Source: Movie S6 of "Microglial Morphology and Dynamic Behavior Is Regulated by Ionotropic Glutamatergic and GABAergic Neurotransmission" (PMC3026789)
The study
The authors film microglia, the resident immune cells of the nervous system, in living flat-mounted mouse retinal explants, and test whether neurotransmitter and ATP signalling affect their shape and the movement of their processes.

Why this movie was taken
It tests two drugs in sequence on one representative microglial cell from a CX3CR1+/GFP mouse, in which microglia carry GFP. Signal appears dark on a light background. The explant is superfused with oxygenated Ringer's solution at 32°C ("Baseline"), then with 10 µM NBQX, a blocker of AMPA and kainate glutamate receptors ("NBQX"), then with 10 µM NBQX plus 1 mM ATP ("NBQX + ATP"), then Ringer's again ("Wash"). Single panel; each frame is a merged confocal z-stack, 40× objective, 10 s apart, 200 frames. The last frame reads 520 sec, too short for 200 frames at that interval, so the printed clock probably restarts in each phase (not confirmed). No scale bar is visible in the frames checked.

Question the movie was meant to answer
Do the cell's shape, extent, branching or process movement differ between the labelled phases, and if so how and how quickly?

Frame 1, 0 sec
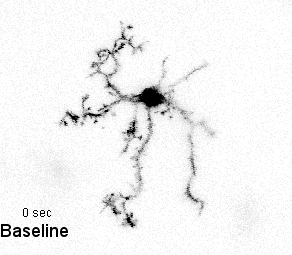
This is a single resident microglial cell in a living retinal explant, its cytoplasm filled with GFP expressed from the CX3CR1 locus. In healthy retina, microglia keep their cell bodies nearly fixed while actin-driven extension and retraction of fine processes samples nearby synapses, neurons and glia. Extracellular ATP is a strong cue for that movement, acting on microglial purinergic receptors. NBQX will block AMPA and kainate receptors, removing a major part of excitatory transmission between retinal neurons. Any change in the microglia could be direct or, perhaps more likely, relayed by neurons or glia, for instance through less ATP release. Adding ATP with the block still in place asks whether purinergic signalling can act without that glutamate input, and the wash tests reversibility.

At baseline the cell is ramified, the form typical of surveying microglia rather than a rounded, amoeboid one. Its compact soma sends out several long, slender processes, some ending in dense tufts of short twigs that probably do most of the local sampling, while others stay thin and sparsely branched. Faint or interrupted stretches are probably very thin segments rather than breaks. One frame cannot show motility, so this arbor is the reference for extent and branching.

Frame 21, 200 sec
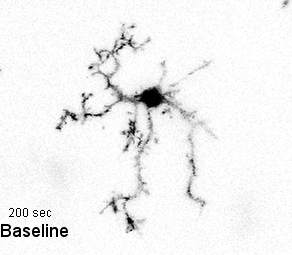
The microglial cell is surveying: it holds its soma and main processes still while rebuilding the twigs at their ends, with little net change in territory. On the process running sideways from the soma, the fringe of short side twigs thins out over 200 s, while its tip reorganises from a comb of stubs by about 100 s into one bent branch reaching slightly further out. In the looped arbor above it, a curled twig opens within the first 100 s, and a neighbouring twig lengthens by 30–70 s then shortens. The short tufted process beneath the soma also lengthens and pulls back, while a far tuft puts out a thin twig late on.

Extension and retraction at separate tips within tens of seconds suggest locally controlled actin assembly and disassembly. In hippocampal slices this undirected surveillance needs tonic THIK-1 potassium current but not P2Y12 receptors (PMC5783715), so whether purinergic tone supports it here is open. Focus shifts could mimic some faint changes. Baseline is thus dynamic but balanced, with gained and lost area nearly equal, so a drug effect must alter that balance or speed.

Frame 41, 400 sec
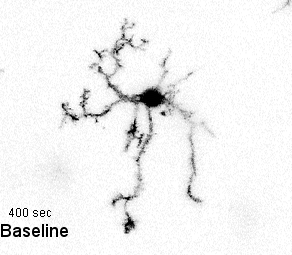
The microglial cell keeps surveying under plain Ringer's, pairing growth at some tips with retraction at others. The thin process rising above the soma lengthens steadily, while its slanting neighbour shortens from about 300 s, so these tips are not simply following one cell-wide signal. The sideways process withdraws most of its outward-bent end within 30–70 s and regrows in the opposite direction, ending as an upturned hook. A fan of twigs on the looped arbor appears by 230 s and is largely gone by 300 s.

The far tufts lose several splayed twigs, including the thin one that appeared late in the last interval, and one tuft draws into a compact knot. Local actin turnover probably drives this remodelling along stable, likely microtubule-supported main processes. The arbor looks slightly simpler by 400 s without any drug, although changing depth could hide fine twigs. A similarly small loss under NBQX would therefore be weak evidence for a glutamate effect.

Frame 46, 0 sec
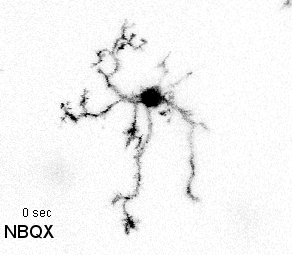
The microglial cell enters the NBQX phase essentially as it left baseline, still ramified, with its soma in place and its main processes covering nearly the same territory. Its last 40 s in Ringer's bring only slow remodelling: the short branch beside the long descending process pulls back slightly, and the thin process above the soma shows a side twig by 440 s. Both changes precede the NBQX label, so they belong to normal surveillance.

Across the switch, the twigs on the looped arbor rearrange into a bent cluster and the sideways process frays at its upturned tip, within the range of baseline turnover. Some processes near the soma look fainter while another looks clearer, probably a small focal shift. The clock restarts with the phase, but the real gap after 440 s is unknown, as is whether NBQX has yet equilibrated in the tissue. This frame is therefore best treated as the starting shape for the glutamate-receptor block, not as evidence of a response.

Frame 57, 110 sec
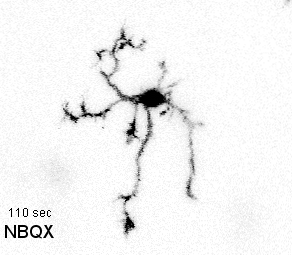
The microglial cell is now retracting at most of its tips together, unlike baseline, where losses were paired with growth. The short tuft beneath the soma starts pulling in its lower twigs by 40-50 s. The process above the soma loses its long oblique end between about 70 and 110 s, its slanting neighbour shortens mainly after 90 s, and the looped arbor and sideways process drop side twigs. The lowest tuft condenses into a smooth wedge. The main processes keep their layout, so the loss is mostly of fine, probably actin-based, twigs.

From about 70 s the soma stretches from round to spindle-shaped, while the adjoining trunks look thicker and darker, perhaps as cytoplasm is drawn inward. A focal shift could add to that contrast, but not easily explain stepwise shortening at several tips. This fits NBQX lowering glutamate-driven activity and, possibly, the ATP that sustains protrusion, but one cell and no vehicle control leave spontaneous drift possible.

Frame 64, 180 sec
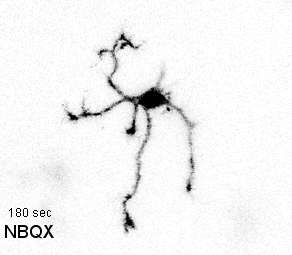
The microglial cell keeps simplifying its arbor under NBQX, withdrawing terminal twigs with no clear new growth to offset them. The short tuft beneath the soma loses its lower twigs by about 130-150 s and ends as a smooth bulb on a thin stalk. The long process farthest from it sheds its bent foot by 120-130 s, shortens a little more and also ends in a knob. The process above the soma loses its knobbed tip by 150 s, the spur at the elbow of the looped arbor shrinks back, and the cross-branch above the lowest tuft is largely resorbed. Change slows after about 150 s.

Bulbous ends probably form as actin-based twigs collapse and their cytoplasm pools at the tip, while the surviving trunks, presumably microtubule-supported, keep their layout. Losses at so many separate tips strengthen the case for a cell-wide shift toward retraction, consistent with reduced glutamate-dependent signalling, though the movie does not show whether lower ATP is the link.

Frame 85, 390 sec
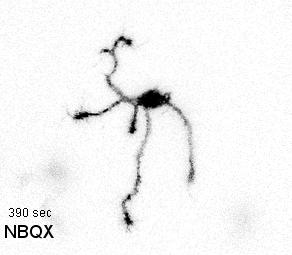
The microglial cell continues to withdraw under NBQX, more slowly than in the first 150 s, and is being pared down to its main trunks. The last thin process above the soma shortens steadily, to a stub by about 290 s and almost nothing by 390 s. The looped arbor draws in its outer curl by about 240–290 s, then merges its forked end into one blunt knob. The sideways process loses most of its upright twigs and thickens into a club as its tip pulls back. The long process on the opposite side loses its elbow spur by about 240 s and ends slightly shorter.

Movement itself is now damped: new growth runs at roughly a quarter of the baseline rate, and retraction at about 40% of it. Cytoplasm probably collects in the blunt ends as actin protrusions fail to be replaced. Bleaching could fade thin twigs but would not pull back dark tips. A few hair-like filaments remain, so protrusion is reduced rather than abolished. The soma stays in place and the trunks persist, so the cell is simplified but not amoeboid. Sustained, one-sided loss with little regrowth favours an NBQX effect over baseline turnover, though slow drift remains possible.

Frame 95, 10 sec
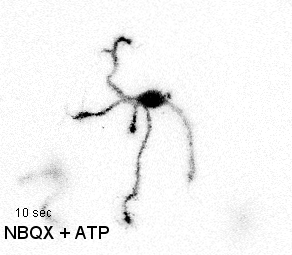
The microglial cell has nearly settled into its reduced form under NBQX, and no response to ATP can be read yet. From 390 to 470 s its soma and trunks hold their layout, and the overall retraction that dominated earlier has almost stopped, as if the remaining processes had reached a new balance. Small movements persist: short hair-like filaments splay around the lowest knob by 440–470 s, and the hooked end of the looped arbor briefly stretches before shortening again. The cell therefore still makes fine, probably actin-based protrusions, but they do not build into lasting branches.

At 10 s of NBQX + ATP, the short process beneath the soma has a thinner stalk and a rounder bulb, and the lowest knob is slightly more compact. ATP may not have equilibrated in the tissue, and a neighbouring cell coming into clearer view suggests a small depth shift. This simplified, near-steady arbor is the reference for judging ATP.

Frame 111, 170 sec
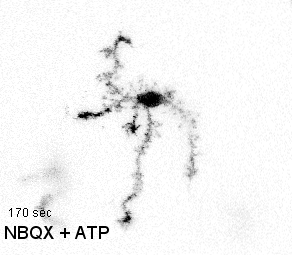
The microglial cell has switched from withdrawal to sprouting: with ATP added and NBQX still present, it pushes out fine protrusions along its whole surface. Little changes by 40 s, but by 50–60 s bumps roughen the long process just beneath the soma and the lowest knob splays. By 90 s most trunks bristle with side twigs, and by 120–170 s they also fringe the soma, while the short process's smooth bulb opens into a star.

ATP probably drives this actin assembly through microglial P2Y receptors such as P2Y12, although 1 mM could also engage P2X receptors or act via neighbouring cells. Sprouting in all directions suits a bath-applied cue with no point source. As twigs spread, the trunks grow fainter and the soma's bright footprint shrinks by about a fifth, probably because cytoplasm moves into the twigs, though focus or bleaching could contribute. Total branch length rises by about 40% while the outlined territory does not grow, so complexity returns without the lost reach. If the block is still effective, AMPA/kainate signalling is not needed for this response, and the simplified cell remained capable of growth.

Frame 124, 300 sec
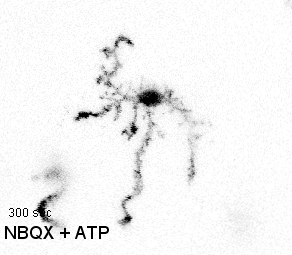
The microglial cell is shifting from sprouting everywhere to growing selectively, so that a few of its new twigs become longer side branches while others are withdrawn. The star on the short process beneath the soma loses most of its spikes by about 210–230 s, and the twigs left on one side lengthen into a small fork by 300 s. Near the soma, a twig grows down from the trunk of the sideways process from about 230 s. On the opposite process, twigs at the elbow reach outward after 260 s, while its splayed end narrows. The soma's footprint keeps shrinking until about 210 s, to roughly 70% of its size before sprouting, then holds.

Probably many actin-based sprouts compete for limited material and only some are stabilised, with receptor desensitisation or ATP breakdown to ADP and adenosine perhaps tempering the initial burst. Gain and loss are now nearly equal but faster than at baseline, so the cell is turning over twigs rather than expanding. The main tips hold their positions. The neighbouring cell's sudden clarity at 300 s signals a depth shift, so the weaker soma fringe then may not be true loss.

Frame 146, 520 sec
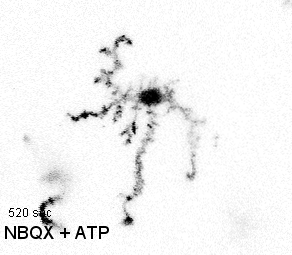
The microglial cell is now consolidating some of its ATP-induced sprouts and, in one place, turning branching back into reach. The blunt club that the sideways process formed under NBQX draws out into a thinner, jagged branch, its tip advancing gradually from about 370–410 s. Beneath the soma, the remaining bulb narrows to a spindle while its fork lengthens unevenly, with its two arms alternately growing and shortening. Cytoplasm stored in these swellings probably feeds new actin-based branches, reversing the earlier pooling.

Growth remains selective: the lowest knob loses most of its fringe, and the bend above it puts out a faint twig at about 420 s, withdraws it, then extends one again at 480–500 s. The opposite process stretches an elbow twig outward until about 360 s; its outer end then remains as two small, fixed spots while the link disappears, either because the link is too thin to see or because a fragment was left behind. That process ends in a small hook without gaining length. Fine hairs still fringe the soma and twigs turn over at nearly twice the baseline rate, so the purinergic drive probably persists. The arbor is more branched than under NBQX alone, but its lost process above the soma has not returned.

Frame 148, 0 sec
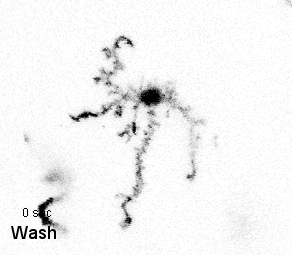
The microglial cell enters the wash still in its ATP-induced form: the main processes keep the same reach, fine hairs still fringe the soma, and side twigs still roughen the trunks. Only local twig turnover shows. Beneath the soma, one arm of the fork fades and shortens while the other persists. The twig hanging from the sideways process draws up into a compact stub, and a side branch of the looped arbor folds inward. At the same time, the lowest knob puts out a small faint protrusion, and its connecting stalk looks fuller.

A few of these changes are already under way at 530 s, so they probably continue the selective pruning seen under ATP rather than mark its removal. ATP and NBQX may both linger in the tissue, and the real gap before the wash clock restarts is unknown. This branched cell, still lacking its process above the soma, is the reference for reversal: losing the short twigs would fit falling ATP, whereas regaining long reach would fit recovery from NBQX.

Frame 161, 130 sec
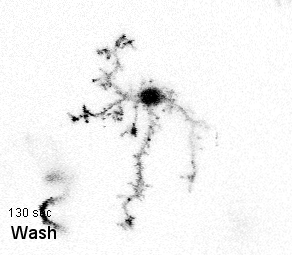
The microglial cell is moving its protrusive activity outward in early wash, clearing its diffuse fringe near the soma while resuming twig growth at its ends. Until about 40 s the main event is loss: the fork beneath the soma collapses to a compact bulb, which keeps only one thin twig by 130 s. From about 80–120 s growth resumes at the ends: the sideways process's dark outer segment, still smooth at 90 s, breaks into knots with upright spurs by 120 s, the lowest knob splays again, and the opposite process replaces its hook with a branched end and a thin, descending twig. The looped arbor's tips also fray, and the lower trunk's fuzz resolves into discrete spikes.

Thinner fringes on the soma and inner trunks fit falling ATP, while tip growth could reflect returning glutamate-driven signalling, or residual ATP during washout. A small focal shift may sharpen the trunks, but not create the spurs. Reach has increased only by about 5%, and the process above the soma is still missing, so recovery remains partial.

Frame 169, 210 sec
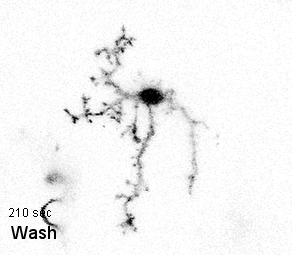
The microglial cell is turning diffuse sprouting into directed branch growth, and for the first time in the wash several tips gain reach. Beneath the soma, the bulb sends out a hair-thin twig by 160 s that lengthens until 180 s, then thickens into a dark, knobbed branch by 200-210 s. This order suggests that an actin-based filament explores first and is then stabilised as the bulb's stored cytoplasm flows in. It ends beside the long trunk, though a merged stack cannot show contact. The sideways process similarly draws its tip into a thin outward branch from about 170 s and lengthens its upright spur, while the looped arbor raises a new terminal twig by 180-200 s.

Meanwhile, the long trunk sheds most of its bristles, keeping a few larger twigs, and the opposite process loses side twigs near its end. Falling ATP plus recovering glutamate-driven signalling would fit this pattern, but the neighbour's fading process hints at a depth shift that could hide some fine hairs. The process above the soma has not regrown.

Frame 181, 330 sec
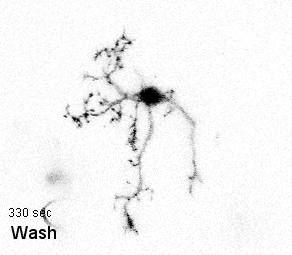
The microglial cell is returning to its surveying form: it clears the remaining ATP-type bristles from its trunks and puts its growth into fewer, longer twigs. The long trunk becomes almost smooth by 310–330 s, while twigs at its lower bend lengthen from about 250 s and the lowest star narrows into a spindle. The short process withdraws the knobbed branch it had sent toward the trunk, straightens and extends downward instead, so that approach was exploratory. The looped arbor stretches a side branch outward, and the sideways process curls its spur and tip without gaining reach. The opposite process loses its elbow twig, while a new fork arm grows from its end after about 290 s.

Above the soma, a hair-thin filament appears, knobbed at 250–270 s and faint at 290–330 s. It leaves the side of the soma nearer the looped arbor and leans toward that arbor, whereas the processes lost under NBQX rose from the opposite side and leaned away. It is therefore new exploration, not regrowth of a lost process. Smoother trunks fit ATP washout, though the fading neighbour suggests a depth shift could also hide fine hairs.

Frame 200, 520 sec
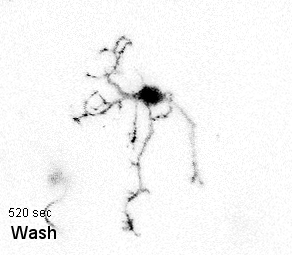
The microglial cell ends the wash still ramified and motile, but pruning more than it builds. The short process beneath the soma sprouts end twigs at 360–390 s, then thins and shortens to a slender stalk with a small knob. The sideways process loses its curled tip and most of its hanging twig, while two of its twigs converge into a loop. The looped arbor sheds an inner cluster after 390 s and shortens its side branch from 430 s. The opposite process lengthens one fork until about 430–460 s, then withdraws most of it.

One twig below the soma's flank does grow throughout, curving round to reach the long trunk in the merged view by about 480–500 s, so actin-based extension still works. Falling ATP probably removes support for many sprouts. The filament above the soma stays faint and never thickens, and neither process lost under NBQX returns. Loss outweighs gain by about half, so the reach gained earlier in the wash is given up again and the outlined territory ends near three-quarters of its baseline size. ATP thus began to restore branching within about a minute, but baseline reach is not recovered; slow NBQX washout, drift or bleaching of fine twigs could contribute.

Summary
Microglia survey retina by extending and retracting fine, probably actin-based twigs from steadier trunks. At baseline (0–440 s), this GFP-filled cell rebuilt its twigs with growth roughly balancing loss, although its outlined territory shrank by about 6%. Under NBQX, retraction dominated from about 40–50 s: twigs disappeared, several tips became blunt, and both processes above the soma were lost, the last by about 390 s. The cell then nearly settled, still moving hair-like filaments. With ATP added and NBQX still present, bumps appeared by 50–60 s, sprouts covered trunks and soma by 90–170 s, and the soma's footprint shrank by about 30% by 210 s. From about 200 s a few sprouts grew into branches while others withdrew. In wash, bristles cleared between 40 and 330 s as growth moved to fewer, longer twigs; reach rose about 10% by 210 s, then fell back. By 520 s the cell was ramified, with about three-quarters of its starting territory. Soma and main trunks persisted throughout. Glutamate-dependent ATP release could link the two drug effects, but this movie does not measure it.

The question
Yes for this cell: shape, extent, branching and movement all differ between phases. NBQX shifts balanced remodelling toward retraction within about 1–2 minutes; by its end the outline is about 24% smaller and branch length about 40% lower than at NBQX 0 s. ATP raises branch length by about 40% by 170 s despite the block, but hardly enlarges the outline. Movement changes too: the area gained plus lost per 30 s is about 4% of the arbor at baseline, 2% in settled NBQX, 7–9% once ATP acts and 6–8% in wash. Wash replaces bristles with smoother trunks and discrete twigs without full recovery.

Single cells in the companion movies agree: NBQX alone (S1) shrinks and stills the arbor, with no recovery of extent in 480 s of wash, so slow washout could explain the poor recovery here. ATP and NBQX added together (S5) do not cause retraction. One cell per movie, a fixed drug order, no vehicle control, an uncertain gap before NBQX, and depth shifts or bleaching still leave causation and reversibility unproven.

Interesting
1. ATP restores branching but not reach here, with sprouts arising along trunks and soma. Uniform delivery alone does not explain this: with ATP alone (S4) another cell's outline grew by about 40%. Prior retraction or the glutamate-receptor block may limit reach. Confidence: high for the pattern, low for the cause. Test: ATP with and without NBQX, before and after retraction, in matched cells, with P2Y12 or P2X blockers.

2. Blunt ends may store cytoplasm for regrowth: in wash (160–210 s), a hair-thin twig left the bulb beneath the soma, then thickened. Confidence: high for the sequence, low for reuse of material. Test: photoactivate a cytoplasmic tracer in the bulb and image an actin reporter.

3. The soma's footprint swells slightly as processes retract under NBQX, shrinks as ATP drives sprouting (also in S4), and partly recovers in wash. The soma may exchange cytoplasm or membrane with its twigs. Confidence: moderate for the size change, low for the cause, because footprint depends on brightness and depth. The neighbouring process that sharpens during ATP does so in a single 10 s step, from a blur already present under NBQX, so it shows a depth shift rather than growth. Test: measure soma volume in full stacks with a volume marker.

